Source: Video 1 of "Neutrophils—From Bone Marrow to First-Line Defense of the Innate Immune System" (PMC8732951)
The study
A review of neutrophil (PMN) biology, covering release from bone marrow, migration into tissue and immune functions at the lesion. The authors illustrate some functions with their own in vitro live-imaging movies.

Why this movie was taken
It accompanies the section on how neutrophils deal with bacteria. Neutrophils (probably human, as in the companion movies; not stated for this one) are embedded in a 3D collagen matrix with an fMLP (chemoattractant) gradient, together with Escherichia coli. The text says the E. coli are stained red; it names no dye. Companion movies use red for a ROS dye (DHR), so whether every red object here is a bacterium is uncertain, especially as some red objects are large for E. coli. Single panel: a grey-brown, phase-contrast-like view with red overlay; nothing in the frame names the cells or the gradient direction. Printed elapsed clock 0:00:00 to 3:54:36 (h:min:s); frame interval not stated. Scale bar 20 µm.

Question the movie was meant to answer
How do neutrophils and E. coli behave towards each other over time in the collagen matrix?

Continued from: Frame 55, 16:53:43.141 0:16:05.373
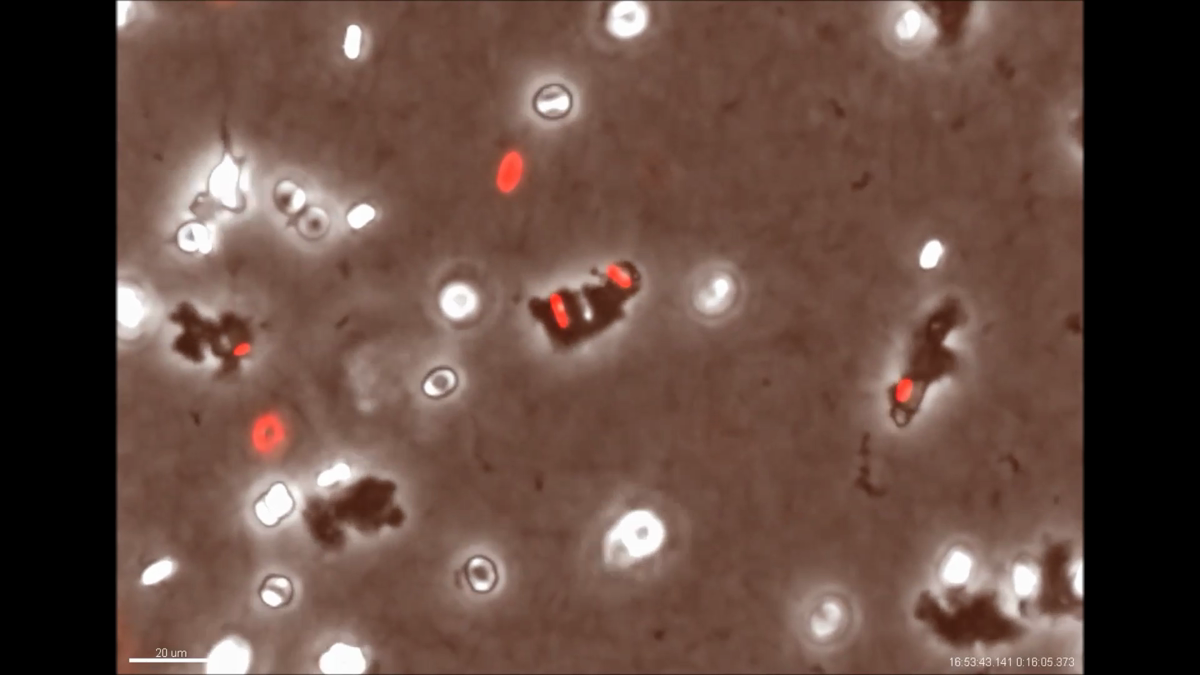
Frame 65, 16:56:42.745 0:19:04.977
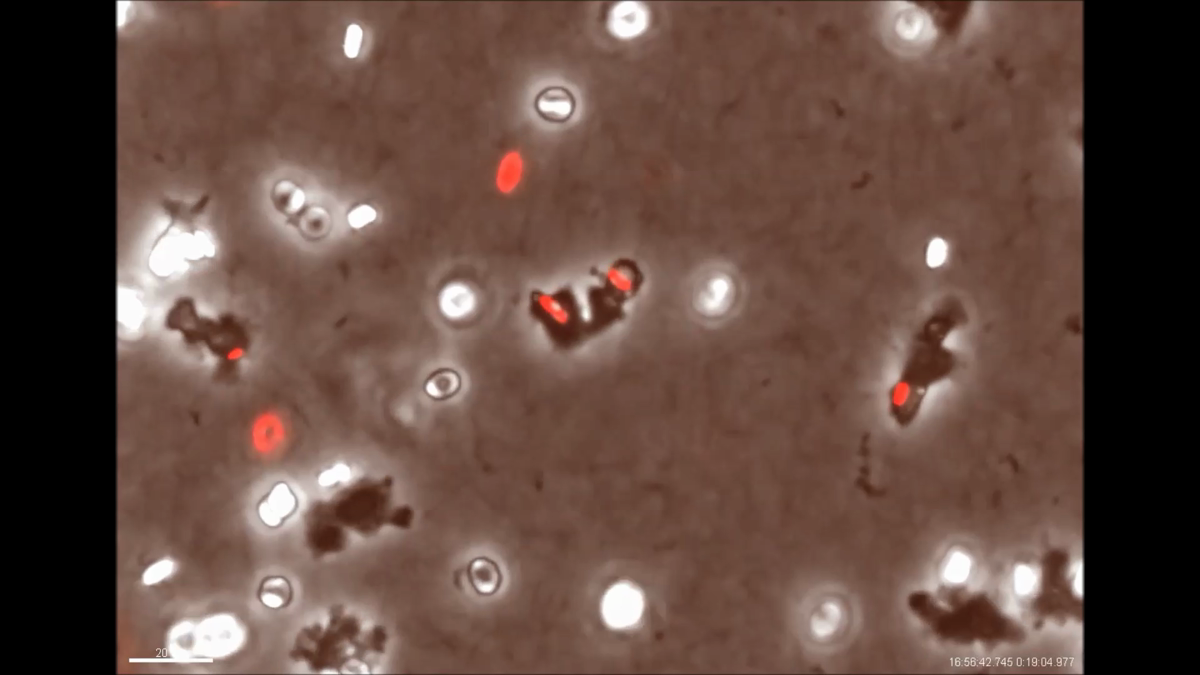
The central neutrophil now seems to hold both targets, and the second looks close to fully enclosed. Its lobe has rounded into a nearly complete ring of cell margin around the stained body, which swings toward upright and then back while staying within that rim. This fits a late phagocytic cup or a new phagosome, though focus cannot prove sealing. A cleft deepens between the cell's two halves, and its first rod tilts with the surrounding body.

The left neutrophil draws in its side lobes and narrows, carrying its edge-held stain about 2 µm. The right one keeps its cargo as the clear rear swellings merge or vanish, so they were transient.

At upper left, the crawling neutrophil moves over its round neighbour, leaving a dark remnant behind. The neighbour briefly appears as bright, elongated pieces, perhaps discs tipped on edge, before being hidden. Climbing over is as likely as engulfment. Elsewhere, a neutrophil crawls about 17 µm and rounds up, and another flattens and ruffles. The free stained bodies and dark rods remain unengaged.

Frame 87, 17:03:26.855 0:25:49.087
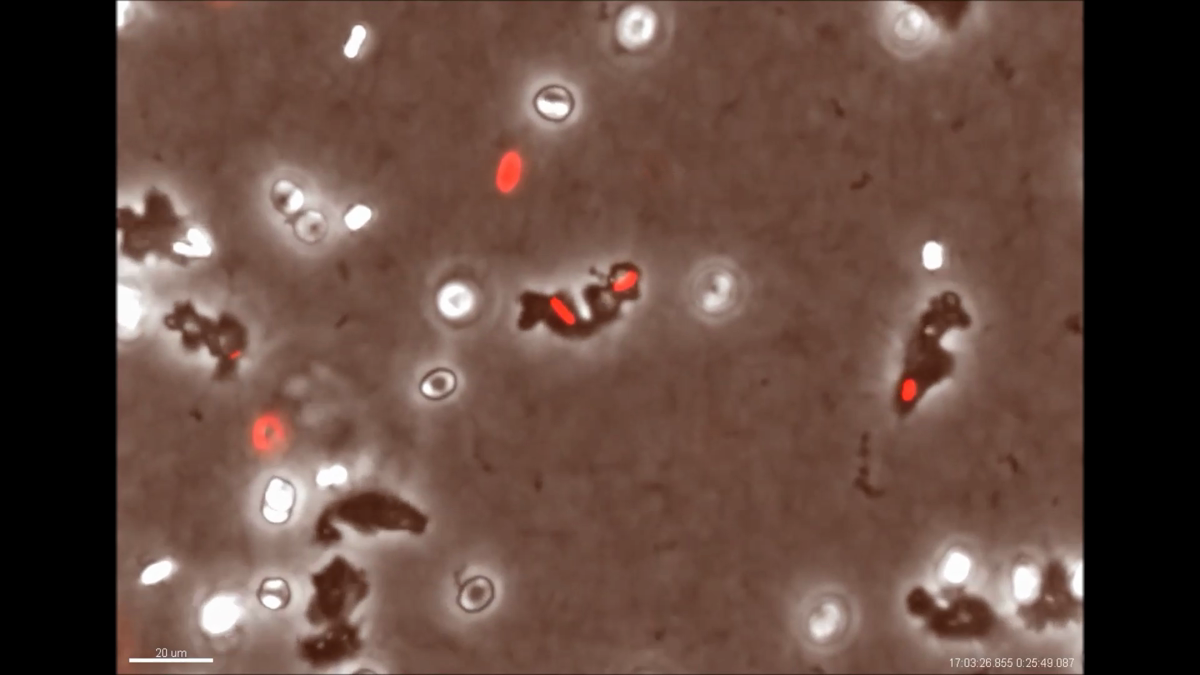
The central neutrophil keeps both targets and reorganises around them instead of migrating. Its second target swings repeatedly, ending tilted the opposite way, yet stays inside the rounded cell margin. Moving loosely without escaping suggests a roomy phagosome or deep cup, though sealing is still unproven. The first rod shifts about 2 µm as the cell sends a new lobe past it on the far side.

The left neutrophil's edge-held stain shrinks to a faint, thin streak, mostly early on, while clear spaces appear in the cell, perhaps vacuoles or thinned regions. Tilting, masking or digestion could each explain the loss. The right neutrophil retains its cargo.

At upper left, the neutrophil flattens and small bright bodies remain uncovered beside it. This favours climbing over its neighbour, not engulfment.

Elsewhere, a round cell travels about 17 µm out through the lower border, and a blurred neutrophil drifts toward the ring-like body in another plane without visibly engaging it. Directions still differ, and the dark rods neither swim nor multiply.

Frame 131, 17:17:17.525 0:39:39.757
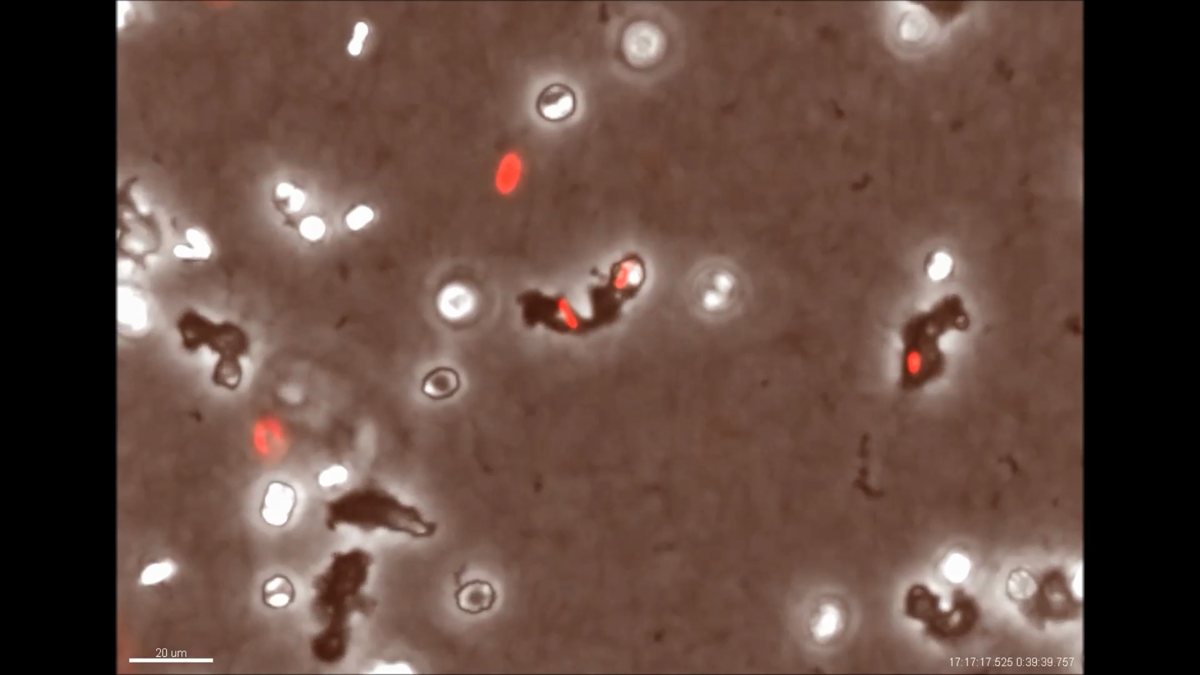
The cargo-bearing neutrophils have largely stopped migrating and now seem to be processing what they took up. In the central cell, the rounded compartment around the second target opens into a phase-bright space, where the target turns repeatedly and its stain shrinks to an irregular patch. This supports a roomy, fluid-filled phagosome. The first rod also narrows beside a clear gap. The left neutrophil's streak fades gradually and is gone by the end, while a clear swelling forms in its lower lobe. The free stained body stays equally bright, so general bleaching is unlikely. Digestion is plausible, but dye quenching, tilting or loss of the bacterium remain possible.

The right neutrophil pulls in its rear and shortens, carrying its cargo about 6 µm forward, probably by myosin contraction.

One bright round cell crawls roughly 40 µm down and then along the lower border, so motility persists. The left-border neutrophil becomes pale and patchy, from vacuolation, damage or defocus. The dark rods neither swim nor multiply.

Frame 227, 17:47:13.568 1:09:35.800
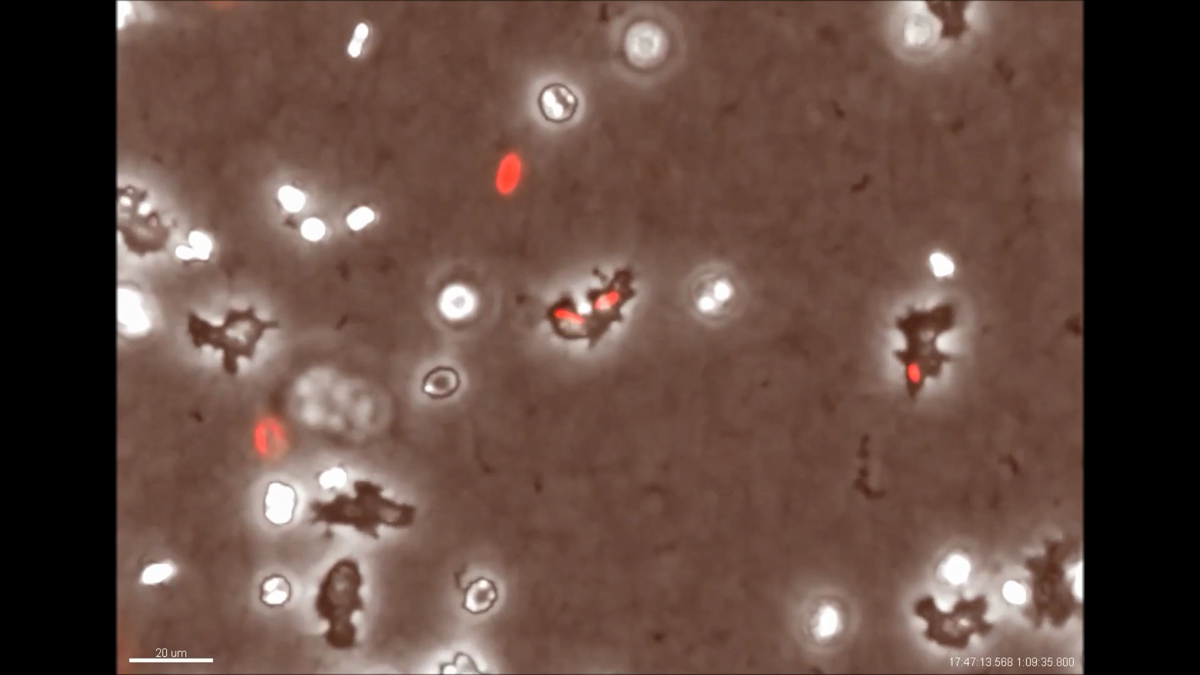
The neutrophils have shifted from crawling to slow contraction in place, and their flattened bodies turn pale. Background contrast is unchanged, yet the five best-seen cells each lose much of their phase-dark area at different times between about 0:45 and 1:10, so this is cellular: thinning, vacuolation or water uptake are all possible. From about 55 min their edges become spiky, probably where margins pull back between adhesion points; osmotic stress, light damage or early death could look similar.

The central neutrophil draws its ends together, bringing its two targets from about 17 to 10 µm apart. The phase-bright space around the second target collapses between about 0:53 and 0:56, and the target again looks like a solid, elongated body. That undercuts digestion as the reason its stain shrank; tilting or masking fits better. A pale space opens instead beside the first rod. The right neutrophil's cargo moves into a narrowing tip and loses about a quarter of its stained area while the large free body stays constant, so loss or turning of that cargo is specific to the cell. The left-border neutrophil darkens again within 5 min, so its paleness was at least partly reversible.

Beside the ring-like body, a blurred neutrophil gradually gathers into an oval packed with pale, rounded lumps. Vacuolation, nuclear swelling or early NETosis are possible, but defocus and the lack of a DNA label leave this open. The dark rods still do not multiply.

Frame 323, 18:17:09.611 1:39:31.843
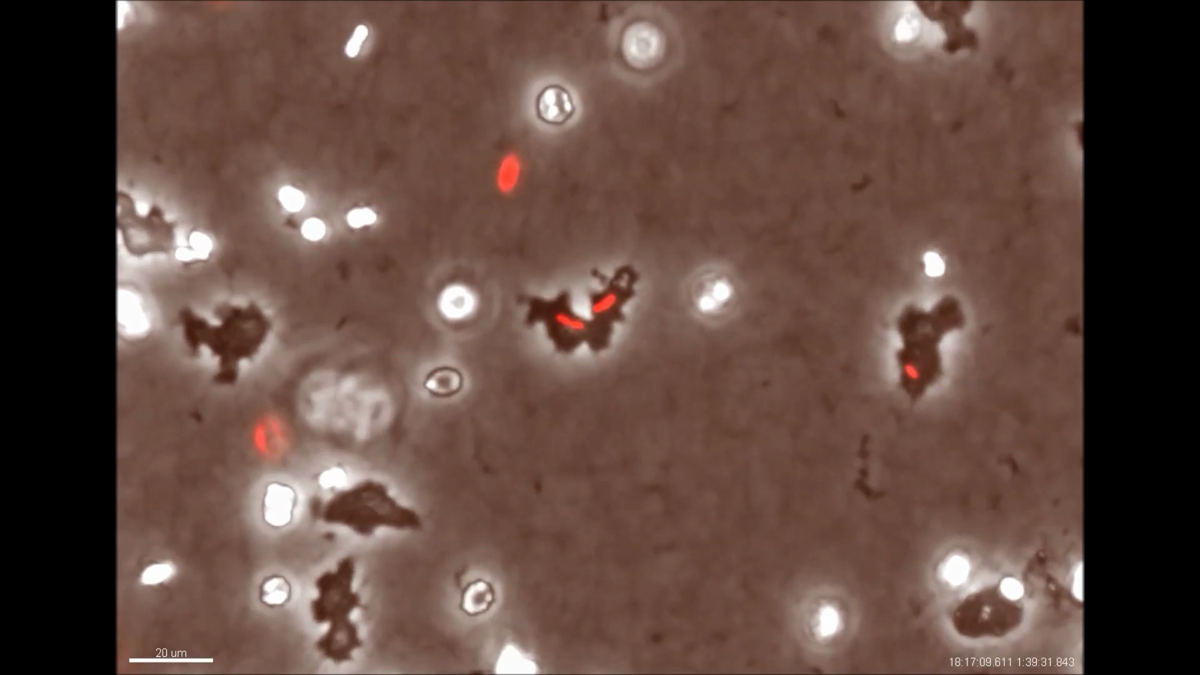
The flattened neutrophils recover much of their lost density: the pale bodies of this phase darken and broaden again by about 1:40, at different times in different cells, so the paling was reversible and these cells were probably still alive and regulating volume. They stay anchored and do not resume crawling.

Two at lower right lose their adhesion. The rightmost draws in its spikes and becomes a compact oval by about 1:13, flickers between pale and dark, and at about 1:24 its dark body vanishes within little more than a minute, leaving a thin, speckled remnant, which fits lysis, though departure from the focal plane is not excluded. Its neighbour then rounds into a smooth oval about 17 µm long, perhaps starting the same course. The left-border neutrophil pales again and, unlike most others, has not recovered by the end.

The central neutrophil keeps both targets, now slender rods about 6 µm long, still roughly 10 µm apart. Their narrowness fits long or unseparated E. coli better than my opening note suggested. The right neutrophil's stain thins to a small streak as its tip widens, by tilting, masking or degradation.

The blurred cell's lumps merge into a convoluted pattern without bursting, so completed NETosis is not shown. A neutrophil still crawls at the lower border, and the free stained bodies and dark rods remain inert.

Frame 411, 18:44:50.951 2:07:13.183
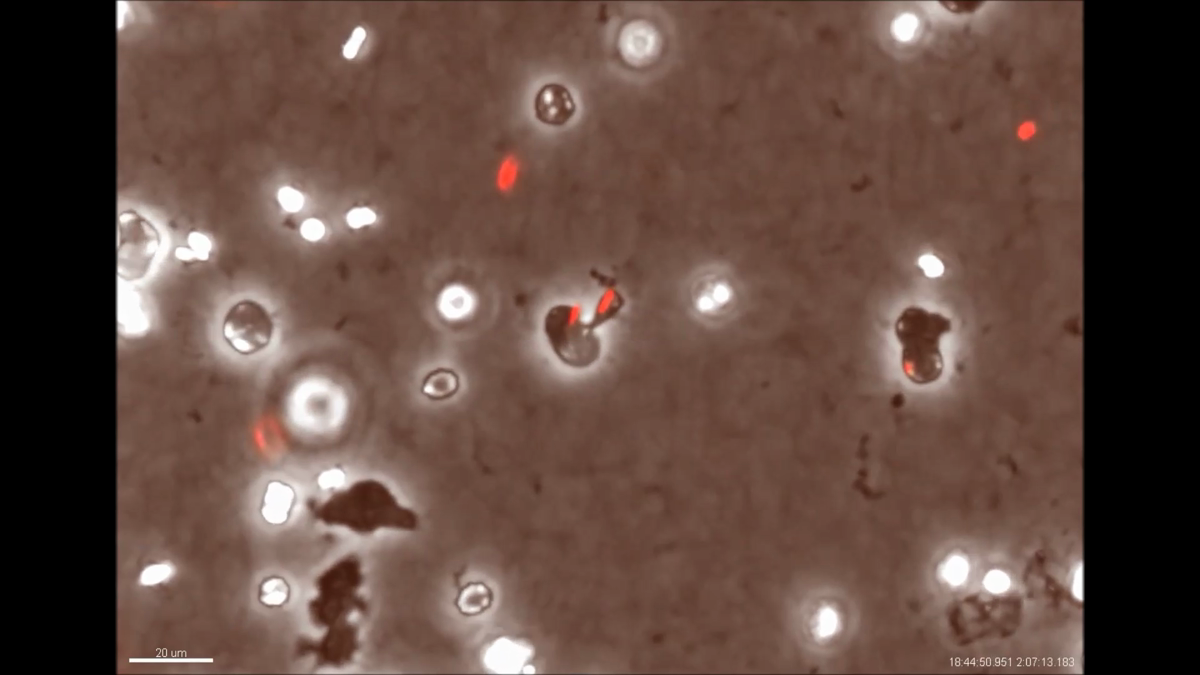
Several neutrophils now lose their flattened, spiky attachment and round up, and one breaks down. The lower-right oval cell becomes a speckled remnant between about 1:43 and 1:45, still in place. It repeats its neighbour's course, so lysis now fits both better than departure from focus.

The left neutrophil rounds from one side at about 1:53 and is a smooth, vacuole-like sphere by 1:58. The left-border cell darkens, bulges, then swells into a pale sphere by the end. Failing adhesion and volume control, probably early death, would explain this, though no viability dye confirms it.

The central neutrophil's left half also smooths into a drop with a pale, swollen pole, joined by a thin stalk to the other. The first rod swings upright near 1:56 and comes to lie at the drop's edge, facing the cleft, so its containment is less certain than the second rod's. The right neutrophil withdraws its tip, apparently leaving a dark fragment, and keeps a small stain.

The blurred lumpy cell gathers itself over about two minutes into a bright, defocused ring by 2:02, so it is rounding up; no burst is seen. A new stained body enters from the right border and moves about 1.5 µm per minute, too slow for swimming.

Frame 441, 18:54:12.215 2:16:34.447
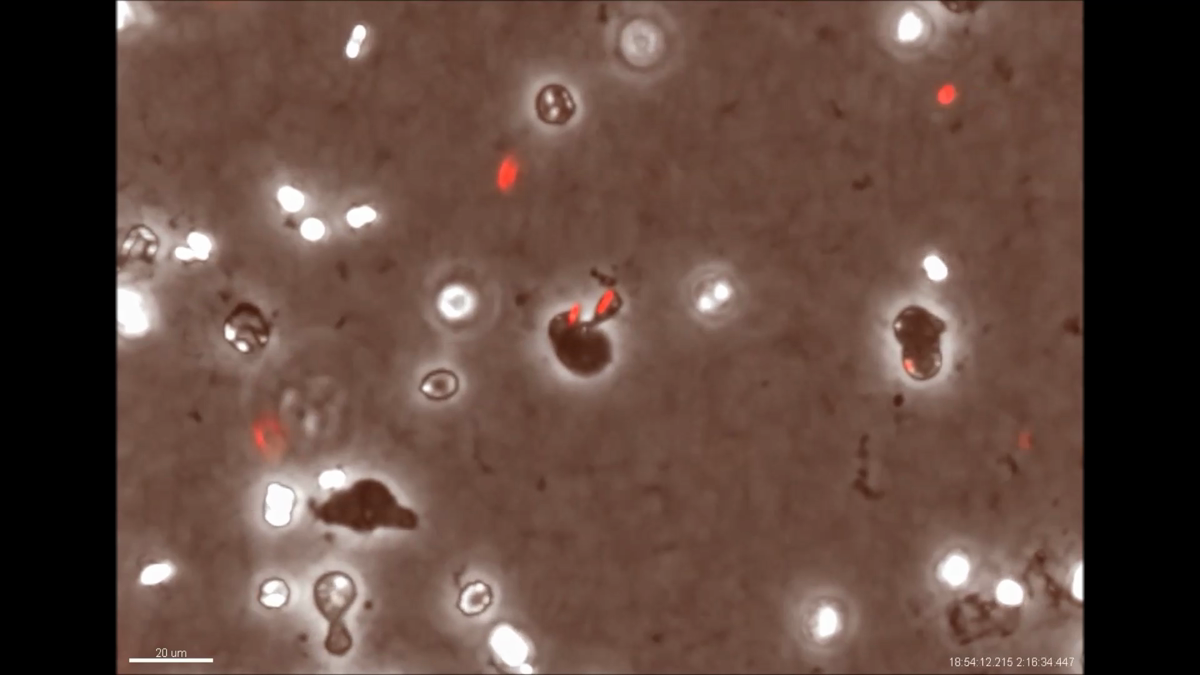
Several neutrophils now go from swelling to collapse, the sequence expected when a cell loses volume control and its membrane ruptures. The break is abrupt each time, within one sampling step of about 40 s: the left neutrophil's smooth sphere becomes a wrinkled, refractile remnant near 2:08, and the left-border sphere follows by about 2:12. The ring-like cell dims slowly, then near 2:16 becomes a faint, granular ghost. In PMA-treated human neutrophils, NETosis also makes cells round up before the membrane ruptures (PMC6138659), but without a DNA label NETosis and other lytic death both remain possible here.

At lower left, a spiky neutrophil smooths and pales into two lobes joined by a stalk within about 2 min, apparently entering the same sequence.

The central neutrophil's larger half rounds and widens from about 13 to 15 µm while its pale pole darkens again, so it swells without becoming clear. The first rod now overhangs that half's edge, partly in the cleft; the second stays inside the smaller lobe. The right neutrophil keeps its small stain. Two free stained bodies, one newly entered from the right border, drift slowly, then shift the same way by about 12 and 7 µm in the last 90 s, suggesting local fluid flow more than swimming.

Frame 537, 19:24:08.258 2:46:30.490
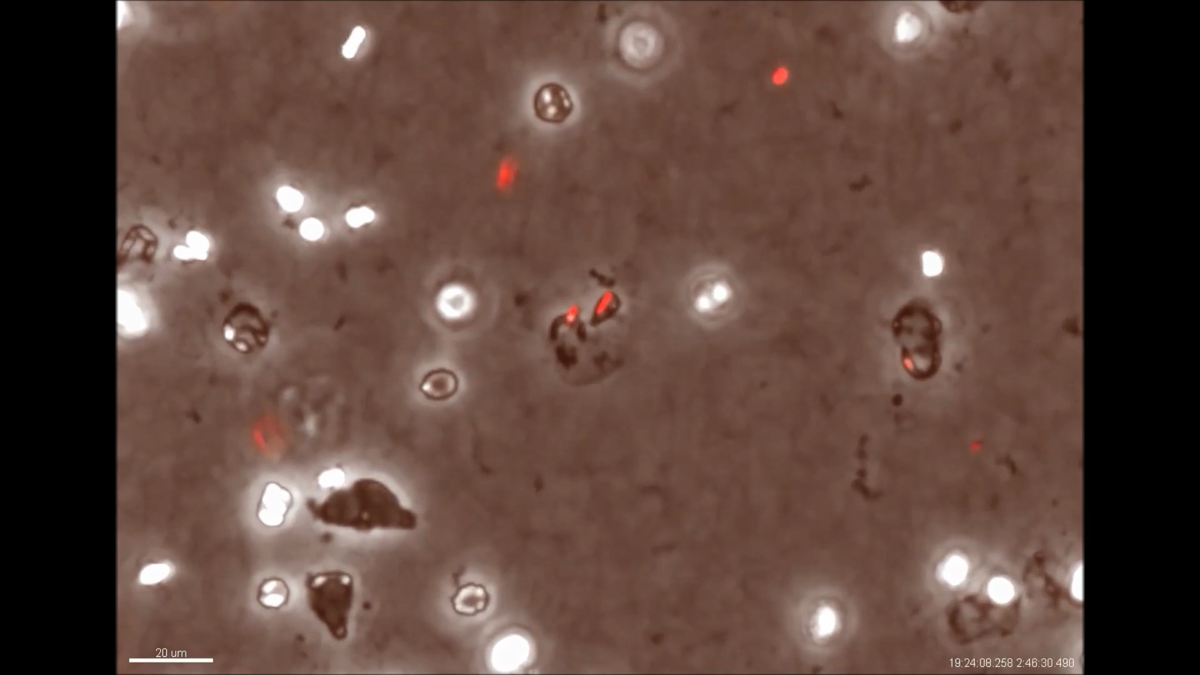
The central neutrophil now lyses. Its large half stays smooth, dark and round until about 2:31:30, then within a single sampling step of about 40 s becomes a pale ghost with a faint outline and dark scraps, as expected when the plasma membrane fails and cytoplasm leaks out. Both rods remain where they were, still stained, one at the ghost's outer edge and one in the small dark-rimmed lobe. Cell death therefore has neither visibly cleared nor dispersed this cargo; bacterial viability is unknown. The right neutrophil fails earlier and just as abruptly: at about 2:20 it loses its dark body and most of its halo, keeping its small stain.

The lower-left two-lobed cell slowly darkens as it shortens, then collapses as suddenly at about 2:30:30. It wrinkles, settles within minutes into a compact, dark triangle and stays put. The timing matches the other ruptures, but it keeps its density, so a condensed corpse fits better than an emptied ghost. Its larger dark neighbour, the neutrophil that had earlier abandoned the ring-like body, remains attached.

One free stained body travels about 40 µm, mostly in two bursts, while the other moves about 12 µm and then stops. That weakens shared flow, though depth or gel trapping could separate them.

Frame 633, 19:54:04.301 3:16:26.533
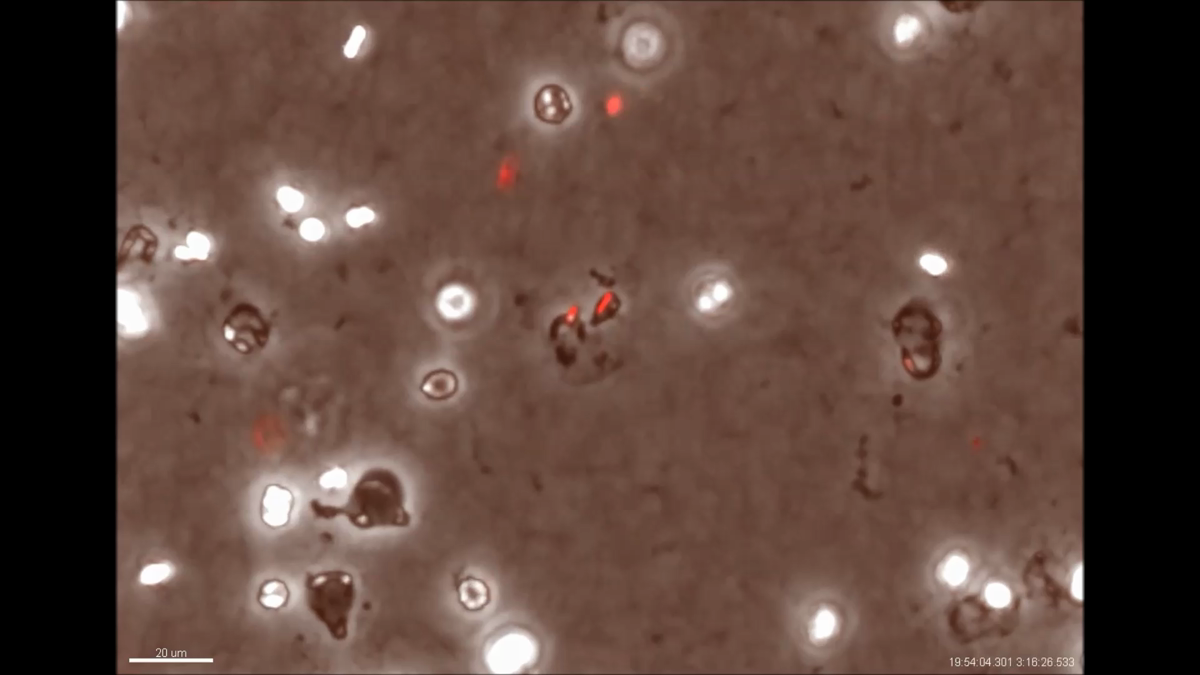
The last large attached neutrophil, at lower left, now loses its spread shape, while the others have stopped changing. This is the cell that earlier tried and abandoned the ring-like body, and it shows no stained cargo. Already smooth and dome-backed along one side, it develops a lighter cap but keeps its footprint until about 3:06. It then draws its mass toward one end, and by 3:16 is a rounded dome trailing a thin tail still stuck at its old edge. The central cell looked similar before lysis, so its cortex and adhesions are probably failing, but the dome stays dark and rupture is not shown.

Its triangular neighbour has not changed, which favours a condensed corpse over recovery. No neutrophil crawls any more. Both rods stay in place in the lysed central cell; the right cell's small stain fades slightly, but so do some free bodies, so digestion need not explain it.

One free stained body ends about 40 µm away after a winding path that partly doubles back, while the other stays put. This suggests diffusion or weak currents in a fluid pocket better than swimming or steady flow. The dark rods do not visibly multiply.

